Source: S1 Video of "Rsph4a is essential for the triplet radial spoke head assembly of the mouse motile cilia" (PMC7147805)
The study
The authors ask what Rsph4a, a radial spoke head protein linked to human primary ciliary dyskinesia, does in the motile cilia of mice. They compare wild-type and Rsph4a knockout mice in trachea, brain ependyma and oviduct, using live imaging of cilia, cryoelectron tomography and immunofluorescence.

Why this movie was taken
It is the wild-type trachea reference for comparison with the knockout. Trachea was dissected at postnatal day 21 into DMEM HEPES with 10% FBS, mounted under a cover glass and filmed with transmitted halogen light through a 100x oil-immersion objective. There is no fluorescent marker; grey levels are transmitted-light contrast. Single panel, with no printed clock or scale bar. Trachea cilia were recorded at 200 frames/s (5 ms per frame); the caption's 10 frames/s appears to be playback speed. If no frames were skipped, 100 frames cover about 0.5 s. The original pixel size was 0.082 µm; whether this file was resized is not stated.

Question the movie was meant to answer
How do the cilia of a normal mouse trachea move, and what path do their tips follow?

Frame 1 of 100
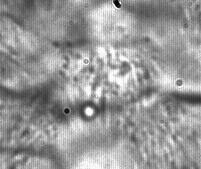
The tissue here is the living lining of a young mouse trachea, where multiciliated cells sit among non-ciliated, largely secretory cells. Each multiciliated cell carries a few hundred motile cilia, which normally sweep mucus toward the larynx. Inside each cilium, dynein arms hydrolyse ATP to slide nine outer doublet microtubules past one another, and anchoring at the base turns that sliding into bending. Radial spokes, whose heads contain Rsph4a, face the central pair and are thought to help determine which dyneins act when, keeping the beat close to one plane, with an effective stroke and a recovery stroke. In patients with radial spoke head mutations, cilia often rotate instead, so the tip path of these wild-type cilia is the reference to establish.

The central cell probably bears a ciliary tuft viewed roughly from above: its surface breaks into short dark strands and dots against bright gaps, as expected for cilia caught at different tilts and depths. Similar fine texture toward the lower right suggests a second ciliated cell, while the smoother surfaces between them are probably non-ciliated cells or lie out of focus. The tissue looks intact, but one 5 ms exposure cannot show whether the cilia are beating, or in what direction.

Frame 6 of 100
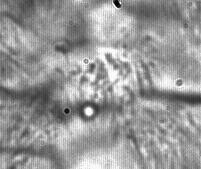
The cilia are beating: over about 25 ms, those of the central cell change tilt and shape while the surrounding cell borders stay put, so whole-tissue drift is not the cause. In the tuft's left and middle parts, several dark spots, probably tips or bent shafts, move quickly toward the lower border, so part of this motion is a shared inward stroke. Along the right flank, short dots and blobs give way, frame by frame, to long, gently curved, nearly parallel strands. These cilia have probably swung from steep to more inclined, bringing more of each shaft into the focal plane. Neighbours adopting similar orientations suggests similar phases of the beat, as expected when basal bodies share a polarity and fluid couples the cilia. Dynein-driven sliding, switched between doublets, would power this bending.

Strands in the lower-right cell also rearrange, supporting its identity as a second ciliated cell. Mouse tracheal cilia elsewhere beat at about 13 Hz at room temperature and 18 Hz at 37 °C (PMC4199259), so this could be only part of one cycle. No tip can be followed out and back, leaving stroke direction and planar versus rotary motion unsettled.

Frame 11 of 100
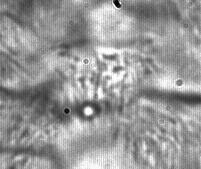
The central cell's cilia are sweeping inward together: mid-tuft, most of the moving texture travels toward the lower border over these 25 ms. The right flank leaves its inclined posture at the same time. Its long parallel strands fade within about 10-15 ms and give way to short dark spots, so the shafts have probably tilted back up or bent out of the focal plane. Neighbours changed almost together, which supports the earlier reading of similar phase.

Near the tuft's upper edge, a short dark segment, probably part of a cilium or small bundle, turns smoothly from steeply oblique to nearly level. A strictly planar beat seen from above would keep its projected direction, so this suggests some sideways swing. Wild-type recovery strokes can include one, and different shaft segments entering focus could mimic it, so it is not evidence of rotation.

Meanwhile the lower-right cell's cilia form long, bowed arcs as the central flank's strands disappear, suggesting that the two cells are at different phases. No tip path has closed yet.

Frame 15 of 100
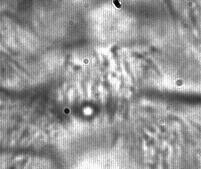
Cilia on the central cell are passing through different parts of their beat at the same moment. Over these 20 ms, the level dark segment near the tuft's upper edge first shortens to a compact spot, then travels steadily to the edge and lengthens again in a steep orientation. The cilium or small bundle has probably stood up nearly end-on and then tilted another way. This passage through a foreshortened stage means the turning seen earlier need not be a sideways sweep, although a curved path remains possible.

On the tuft's left flank, dark spots, perhaps tips or bent shafts, run the other way, toward the lower border, covering up to about twice the distance per frame of the outward-moving spot. That is a first sign that inward motion is the faster leg. Cilia across this cell are therefore probably out of phase, and the near-synchrony noted earlier is only local.

Long strands are re-forming on the right flank as the lower-right cell's arcs break into shorter pieces. The strands do not restore the pattern seen around frame 6, so they do not mark a completed cycle, and no path has closed.

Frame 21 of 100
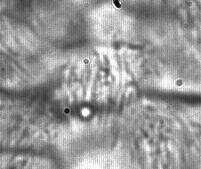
Some cilia on the central cell seem to be nearing a turning point while neighbours still swing. At the tuft's upper edge, the dark spot tracked earlier advances only slightly, then lingers for about 20 ms. Wild-type airway cilia can pause between strokes, but a tip turning within the focal plane would look similar. From the right, a second short segment moves in beside it and becomes nearly level; it occupies a different place from the earlier level segment, so it may not be the same cilium returning.

On the opposite flank, one spot fades toward the lower border while another condenses above it, moves the same way and blurs within about 25 ms, as if neighbouring cilia follow with a short delay.

Mid-tuft, long strands aligned between upper and lower borders sharpen, probably marking a shared beat axis. Right-flank strands persist longer than around frame 6, so this region is slowing rather than simply repeating its earlier posture. No tip path has closed.

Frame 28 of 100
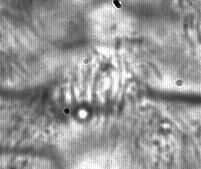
Much of the central tuft has entered a slow phase. Over about 35 ms, the strands running between its upper and lower borders keep nearly the same alignment and sharpen only gradually, whereas similar strands earlier vanished within 10-15 ms. The cilia are probably pausing or creeping through a slow part of the stroke, with little net bending. This follows the inward sweep of the first 100 ms, and isolated mouse tracheal cilia also slow between a fast effective stroke and the recovery stroke (PMC6197291), so the lull may be that step. They are not fully arrested: a mid-tuft dark spot drifts toward the upper border while broadening and softening, and the spot at that border becomes a short, steep segment, suggesting a tip or bent shaft tilting slowly.

In the lower-right cell, spots and short strands keep regrouping, so its cilia remain active and the slowing is not tissue-wide. The refractile droplet beside the central tuft shifts slightly sideways, perhaps nudged by cilia or fluid, but too little to establish flow direction.

No tip has returned along a traceable path.

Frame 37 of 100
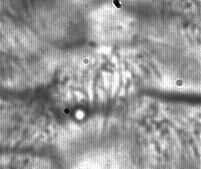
The slow phase is ending unevenly: fast inward strokes restart on the central tuft's right flank and deep in its middle, while the left half stays the least active part. On the right flank, inward motion prevails over the last 20-25 ms, with dark spots, probably tips or bent shafts, heading toward the lower border at about twice the pace of outward-creeping ones. The left half's long strands lose contrast and break into short spots and arcs with little travel, so its shafts have probably tilted rather than swung. Several strands mid-tuft keep their alignment. This local timing offset fits a partly coordinated tuft, though it does not establish a metachronal wave.

At the upper edge, the level segment on the right shortens into a compact oblique spot and fades, and the spot that had lingered at the border starts back inward. On the left, another appears and advances steadily outward over about 30 ms. Neighbouring cilia are therefore on opposite legs.

In the lower-right cell, a curled dark outline forms and breaks up within about 20 ms. It is probably overlapping bent shafts, and a ring in one frame is not a circular tip path.

The droplet drifts steadily leftward, across the strand axis; cilia or fluid may be pushing it, but the effective-stroke direction remains uncertain.

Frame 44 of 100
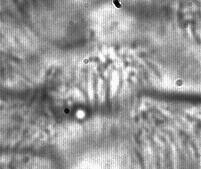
Cilia on the central cell are split between strokes: some swing inward while mid-tuft shafts are still in their slow phase. Those shafts become straighter and sharper over these 35 ms, aligned from the lower border toward the upper one. Above them, the spot that had lingered at the upper border, probably a tip or bent shaft, runs inward into the tuft and joins dark material gathering there. On the right flank, other spots also run toward the lower border, about twice as fast as their outward-moving neighbours, favouring inward as the faster leg. One spot there moves outward and becomes a hook, perhaps a bending distal shaft. On the left, the spot that reached the upper border continues slowly past it, turning steeper and fading, probably near the end of its swing.

The lower-right cell is also changing posture: within about 25 ms its scattered spots become long, nearly parallel, bowed strands, so many of its cilia have probably inclined together. At the upper right, strands also sharpen, probably on a third ciliated cell. This supports local synchrony with phase differences between cells.

The droplet stops drifting leftward near frame 40 and edges back, which favours local rocking over net flow. No tip path has closed.

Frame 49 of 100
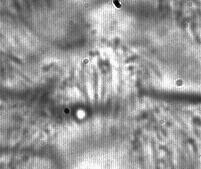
The central cell's cilia are starting to leave the slow phase mid-tuft, again locally. The broad dark strand right of centre fades within about 10-15 ms, probably as its shafts bend or tilt out of focus, while the strands beside it hold their alignment.

Distally, a dark spot advances slowly and almost straight past the upper border, and a short level segment to its left creeps the same way. These are probably tips or bent shafts swinging outward along the strand axis, which supports a shared beat axis, though this is only one leg of the path. On the right flank, the hook resolves into two short, gently slanted segments, the upper one lengthening, consistent with distal shafts tilting into the focal plane. The looped outline forming mid-tuft is probably overlapping cilia.

In the lower-right cell, many of the bowed strands break into spots within about 10-15 ms, so its cilia have probably left their inclined posture while parts of the central tuft still linger. Stroke direction and a closed tip path remain unresolved.

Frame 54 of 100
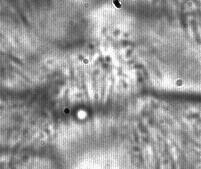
Several cilia on the central cell are now reaching outward together, as expected if their basal bodies share an orientation. Over these 25 ms, dark spots, probably tips or strongly bent shafts, creep past the upper border in much the same direction. The leading one fades, while the level segment to its left contracts into a compact spot as it advances. On the right flank, a slanted segment shortens, then steepens as it moves outward, so its distal shaft probably tilts through a more end-on posture. This slow leg could be the recovery stroke, since the inward strokes seen earlier were faster, but without one cilium's return, that is a guess.

Mid-tuft, the dark central strand loses contrast, so the slow phase is ending there too. The looped outline separates into distinct spots almost in place, supporting overlapping cilia rather than a circular path.

The lower-right cell's spots give way to long, slanted strands within about 15-20 ms, so many of its cilia have probably inclined again. Its pattern changes about as fast as the central tuft's, so there is no sign that it cycles faster.

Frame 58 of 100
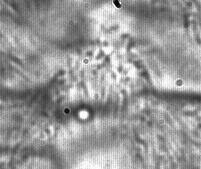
The central cell's slow phase is now breaking up across most of the tuft, while its distal cilia keep swinging outward; around two-thirds of the upper tuft now moves that way, so this leg is widely shared. Within about 10-15 ms the long mid-tuft strands lose contrast and give way to short spots, so their shafts have probably bent or tilted out of focus; one strand on the left keeps its alignment.

Beyond the upper border, the leading spot lengthens into a nearly level segment, and the one to its right advances with little turning. Tips or bent shafts on the right flank follow the same way. Near the upper left, two spots also slip sideways, so some paths may be curved, though exchange between cilia could mimic this.

In the lower-right cell, the slanted strands fragment within about 10-15 ms, another change of posture that shows continued beating without revealing its rate. The droplet edges further right, supporting rocking rather than steady transport. Without a traceable return, planar and curved tip paths cannot yet be separated.

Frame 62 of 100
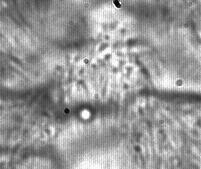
The central cell's distal cilia keep swinging outward together, at a nearly even pace, as expected when basal bodies share a polarity. Over these 20 ms several dark spots in the upper tuft and on the right flank advance toward or past the upper border. One beyond the border shortens from a level segment to a dot and veers slightly sideways, so its distal shaft probably tilts toward end-on along a gently curved path. The arc ahead of it fades, probably by leaving focus.

One spot near the upper left moves the opposite way and fades within about 15 ms. It may belong to a cilium on its return leg, but its outward leg was not followed. Mid-left, a spot caps a trailing strand, which supports reading such spots as tips or bent distal shafts.

Fine strands reappear near the lower border, probably as proximal shafts incline again. In the lower-right cell, slanted strands break up and one compact spot darkens, consistent with continued beating. The droplet drifts steadily right, still without establishing net flow. No tip path has closed.

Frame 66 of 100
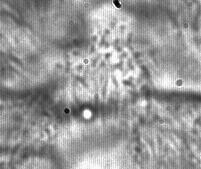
The central cell's cilia are still on their slow outward leg, but many distal shafts are now changing tilt more than they are travelling. Over 20 ms, one right-flank spot creeps toward the upper border while lengthening into a dark, nearly level wedge; mid-left, the spot capping a strand softens into a single slanted segment. In both, a bent distal shaft is probably rotating from nearly end-on into the focal plane as dynein-driven sliding reshapes it. Near the upper border, one spot barely advances while a level segment to its right breaks up, so neighbours probably differ slightly in phase.

The lower-right cell's strands re-form within about 5 ms and become long, curved and fanned. Broadly inclined postures have come and gone there several times, but the strand pattern of each does not match the earlier ones. They may belong to different cilia or different points of the beat, so no beat rate can be read from them. No tip path has closed, so planar and curved paths remain unseparated.

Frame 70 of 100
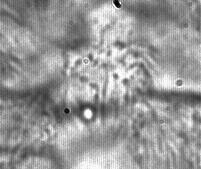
Cilia of the central cell are now moving in both directions at once: most distal shafts still creep outward, while one upper-left spot, probably a tip or bent shaft, runs steadily back toward the lower border. Over 20 ms it covers about twice the distance or more of its outward-creeping neighbours. It appears to retrace a slower outward leg that began near frame 43 and turned near frame 61, staying close to the same line. It was faint for about 15 ms around the turn, so the match is probable rather than certain. This makes it likelier that the slow outward leg is recovery and the faster return the effective stroke, and that the beat is nearly planar.

Elsewhere, shafts change tilt with little travel. The right-flank wedge, a mid-left segment and a short mid-tuft strand each contract into compact spots, probably tilting toward end-on, so the wedge's earlier lengthening was brief. Below them, one straight strand sharpens, suggesting little bending there. Farther out on the right flank, spots give way within about 10 ms to long, parallel arcs, probably neighbouring shafts inclining together.

The lower-right cell's fan stays clear for about 10 ms, then loses contrast as its posture changes. No tip has yet been followed through a whole cycle.

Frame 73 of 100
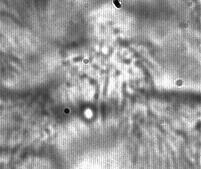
Return strokes now seem to be spreading on the central cell while most of its distal cilia still creep outward. On the left flank a spot, probably a tip or bent shaft, appears and runs steadily toward the lower border. Another in the upper left moves the same way but fades, and one newly visible beyond the upper border starts inward within the last 5 ms. The left-flank spot covers about two to three times the distance per frame of outward-moving neighbours, favouring a faster return leg, though these may not be the same cilia.

Mid-left, one cilium is unusually traceable: its hooked shaft stays fixed at its lower end while its upper end advances slowly outward. The fixed end probably lies near the base, so bending, not drift, carries the distal shaft. To its right, a spot gives way to a straight strand, probably a shaft tilting into focus.

The lower-right cell's cilia remain broadly inclined. No tip path has closed.

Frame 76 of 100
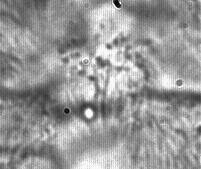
A return stroke is now clearer at the central cell's upper border. The spot that had just started inward, probably a tip or bent shaft, continues toward the tuft for all 15 ms. It covers about two to three times the distance per frame of its outward-creeping neighbours, which supports a fast effective stroke and slower recovery. Midway it briefly looks like the end of a long slanted strand, then part of an arch, as if a bent shaft, or several overlapping shafts, passes through focus; these shapes are not its tip path.

Mid-left, the traceable hooked cilium slows: its upper end advances less each frame while its lower end stays put before blurring, so it may be nearing its turning point. The left-flank return spot fades within about 5 ms, so that return stroke cannot be followed further.

The lower-right cell keeps fanned, inclined strands about 50 ms after they re-formed, so many of its cilia are now changing slowly while the central tuft is at its most active. No tip has been followed through a whole cycle.

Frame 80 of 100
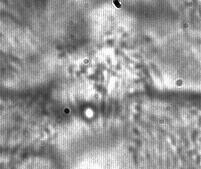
One return stroke on the central cell can now be followed, and it speeds up as its cilium re-enters the tuft. The spot beyond the upper border, probably a tip or bent shaft, travels farther in each 5 ms step and ends well inside the border. Its left-hand neighbour creeps the opposite way at a steady pace. The two pass midway, briefly aligning into what looks like one level bar: two cilia half a stroke apart, not one turning sideways. Fast inward and slow outward motion along nearly opposite directions fits an effective-recovery asymmetry and favours a largely back-and-forth beat over rotation, though no single cilium has closed a path.

Mid-left, the hooked cilium's upper end almost stops, consistent with a turning point, but its shaft breaks up as focus is lost, so no return is seen. A dark mass above it shifts gradually toward the lower border, perhaps overlapping cilia starting back.

The lower-right cell finally leaves its long inclined posture, the fan fragmenting into spots over about 10 ms.

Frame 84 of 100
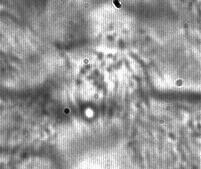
Neighbouring cilia on the central cell are at opposite ends of the beat. Beyond the upper border, one spot, probably a tip or bent shaft, moves outward for about 15 ms and then almost stops, while the darker one to its right hardly advances; both are probably near their outward turning point. Meanwhile a new spot to their left heads steadily inward, as does one on the left flank. The new spot travels nearly twice as far per frame as its neighbour did outward, so the faster inward leg recurs in another cilium, although the left-flank spot is slower.

The return followed earlier probably slows inside the tuft, where its spot becomes a slanted strand, but overlap makes its identity uncertain. The mid-left mass barely moves, which weakens the idea that it was starting back. On the right flank, spots give way within about 10 ms to a long smooth arc, probably several shafts inclining in line.

The lower-right cell's spots regroup into slanted strands, so it is still beating. No tip has been followed through a whole cycle.

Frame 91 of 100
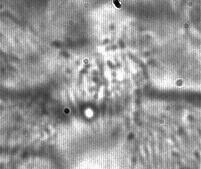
Cilia at the central cell's outward turning point do not all reverse together. Beyond the upper border, the right-hand spot stays put for all 35 ms, as though its cilium rests before reversing, although a shaft held at focus or debris could look the same. Its left neighbour probably turns back: its spot lengthens, and dark material shifts inward over about 15 ms, but another spot then creeps outward nearby, so identities may have been exchanged.

On the left flank, one spot keeps moving toward the lower border before fading. The mid-left mass barely changes for about 10 ms, then breaks into spots, one drifting the same way, so some of its cilia probably do return. Mid-tuft, a level bar gives way within about 10 ms to a long strand along the beat axis, then to a hook, probably as shafts bend through focus.

The right-flank arc persists, suggesting slow local motion. In the lower-right cell, strands regroup while a darkening spot creeps toward the central tuft. No tip path has closed.

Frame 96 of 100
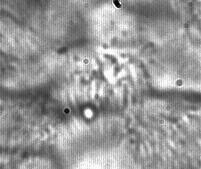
The central cell has come back to a posture it held about 435 ms earlier, so roughly one beat cycle has passed. The dark segment slanting to level at the tuft's upper edge, its bright surround and the dark bar at the upper-left border all closely resemble frames 8-10. That gives about 2.3 Hz if frames are 5 ms apart, well below the 12.6 Hz reported for mouse trachea at room temperature (PMC4199259), so the beat is slow here or the frames are closer together than assumed.

Cilia are again returning inward, at unequal rates. At the upper border, the left spot, probably a tip or bent shaft, creeps steadily inward for all 25 ms. On the left flank, another moves the same way roughly twice as far. These cilia probably share a beat axis but differ in phase, and the slower one may be just leaving its turning point.

The right-hand border spot, which had seemed to rest, joins its neighbour in a level bar, then breaks up within about 15 ms, making a moving cilium likelier than fixed debris. Mid-tuft, the hook straightens over about 10 ms and aligns with a newly visible spot to form a long slanted segment, whose upper part then turns more level. Because several shafts may contribute, this is not clear evidence of rotation.

The right-flank arc starts to fragment. In the lower-right cell, the dark spot splits and fades as long, slanted strands spread, so its cilia have probably inclined again.

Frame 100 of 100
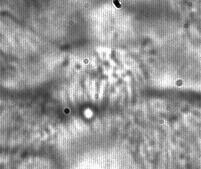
Return strokes continue on the central cell's left flank as the movie ends. One spot, probably a tip or bent shaft, runs toward the lower border with larger steps over the last 10 ms. Another, visible from about halfway through these 20 ms, follows in nearly the same direction, consistent with neighbours sharing a beat axis. The upper-border spot that had crept inward now moves about twice as fast, so its slow start was probably acceleration out of the turn. In the upper tuft, the long slanted segment splits. Its upper part steepens and creeps outward, much as the segment there did around frames 11-15, so the repeat of the earlier cycle continues; the rest breaks into spots, so several cilia probably made up that segment and its turning was not one cilium rotating.

The right flank's strands form smooth arcs before breaking up, and the lower-right cell's inclined strands fragment within about 10-15 ms, so both regions keep beating.

Across about 0.5 s, slow outward and faster inward legs along a shared axis favour a largely back-and-forth beat, with local synchrony, pauses and slight sideways deviation. Wild-type cilia with Rsph4a would be expected to behave this way. The tuft's posture repeated once, but no single tip was followed through that whole cycle.

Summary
Multiciliated tracheal cells move fluid by bending cilia: dyneins slide the axoneme's outer doublets, and radial spokes with the central pair are thought to time which dyneins act. Here, the central cell's cilia pass through roughly one beat cycle in about 0.5 s. In the first 100 ms, mid-tuft and then left-flank cilia swept quickly toward the lower border. From about 100 ms much of the tuft slowed, its shafts aligned along one axis. Fast inward strokes restarted first on the right flank and deep mid-tuft (150-220 ms), while the left half stayed quiet. From about 215 to 330 ms most tips or bent shafts crept outward past the upper border together. Inward strokes then spread, unevenly, from about 310 ms to the end. Around 475 ms the tuft returned to its posture of about 40 ms, roughly 435 ms earlier. The lower-right cell beat with a different phase, changing fastest near 150-225 ms and slowest near 350-375 ms.

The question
Largely yes. Normal tracheal cilia here swing back and forth along a shared axis, slowly outward and about 1.6 times faster inward, in every quarter of the movie. Most paths lie within about 15 degrees of that axis. One tip or bent shaft was probably followed out and most of the way back along nearly the same line (frames 43-73), though it was faint around the turn. There is no consistent turning in one sense, whereas the companion knockout trachea movie, examined the same way, does show it. The effective stroke therefore probably points toward the lower border, with the slow outward leg as recovery; isolated mouse tracheal cilia likewise have a fast effective stroke, a slower drift and a recovery stroke (PMC6197291). Small sideways deviations mean a narrow curved path remains possible. No tip was followed through a whole cycle, height was not seen, and flow was not measured, so the stroke assignment is not proven.

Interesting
1. The cycle of about 435 ms is about 2.3 Hz at 5 ms per frame, against 12.6 Hz reported for mouse trachea at room temperature (PMC4199259). The cilia may be slowed by the cover glass, ATP supply or pH, which lengthens the intervals between beats in isolated cilia (PMC11312401), or the frames may be closer together than stated. Confidence is fairly high for the repeat, though only one was seen, and low for the cause. Longer recordings with a printed clock, controlled temperature and varied viscosity would test it.

2. The droplet beside the tuft moved left, fastest at about 75-180 ms, reached its leftmost point near 195 ms and returned by about 390 ms, mainly across the shaft axis. Its travel was about 0.8 µm if the file was not resized. One swing takes about as long as the beat cycle, so rocking driven by the cilia is likely; whether by local flow or direct contact is a guess. Tracer beads at several heights, followed alongside ciliary phase, would separate these.

3. Neighbouring cilia passed in opposite directions around 380-395 ms, and groups left the slow phase at different times. Fluid coupling, with or without differences in basal-body orientation, could produce such phase offsets. Confidence is moderate for the offsets, low for a metachronal wave. Sparse tip labelling, phase mapping over many beats and basal-foot staining would test this.

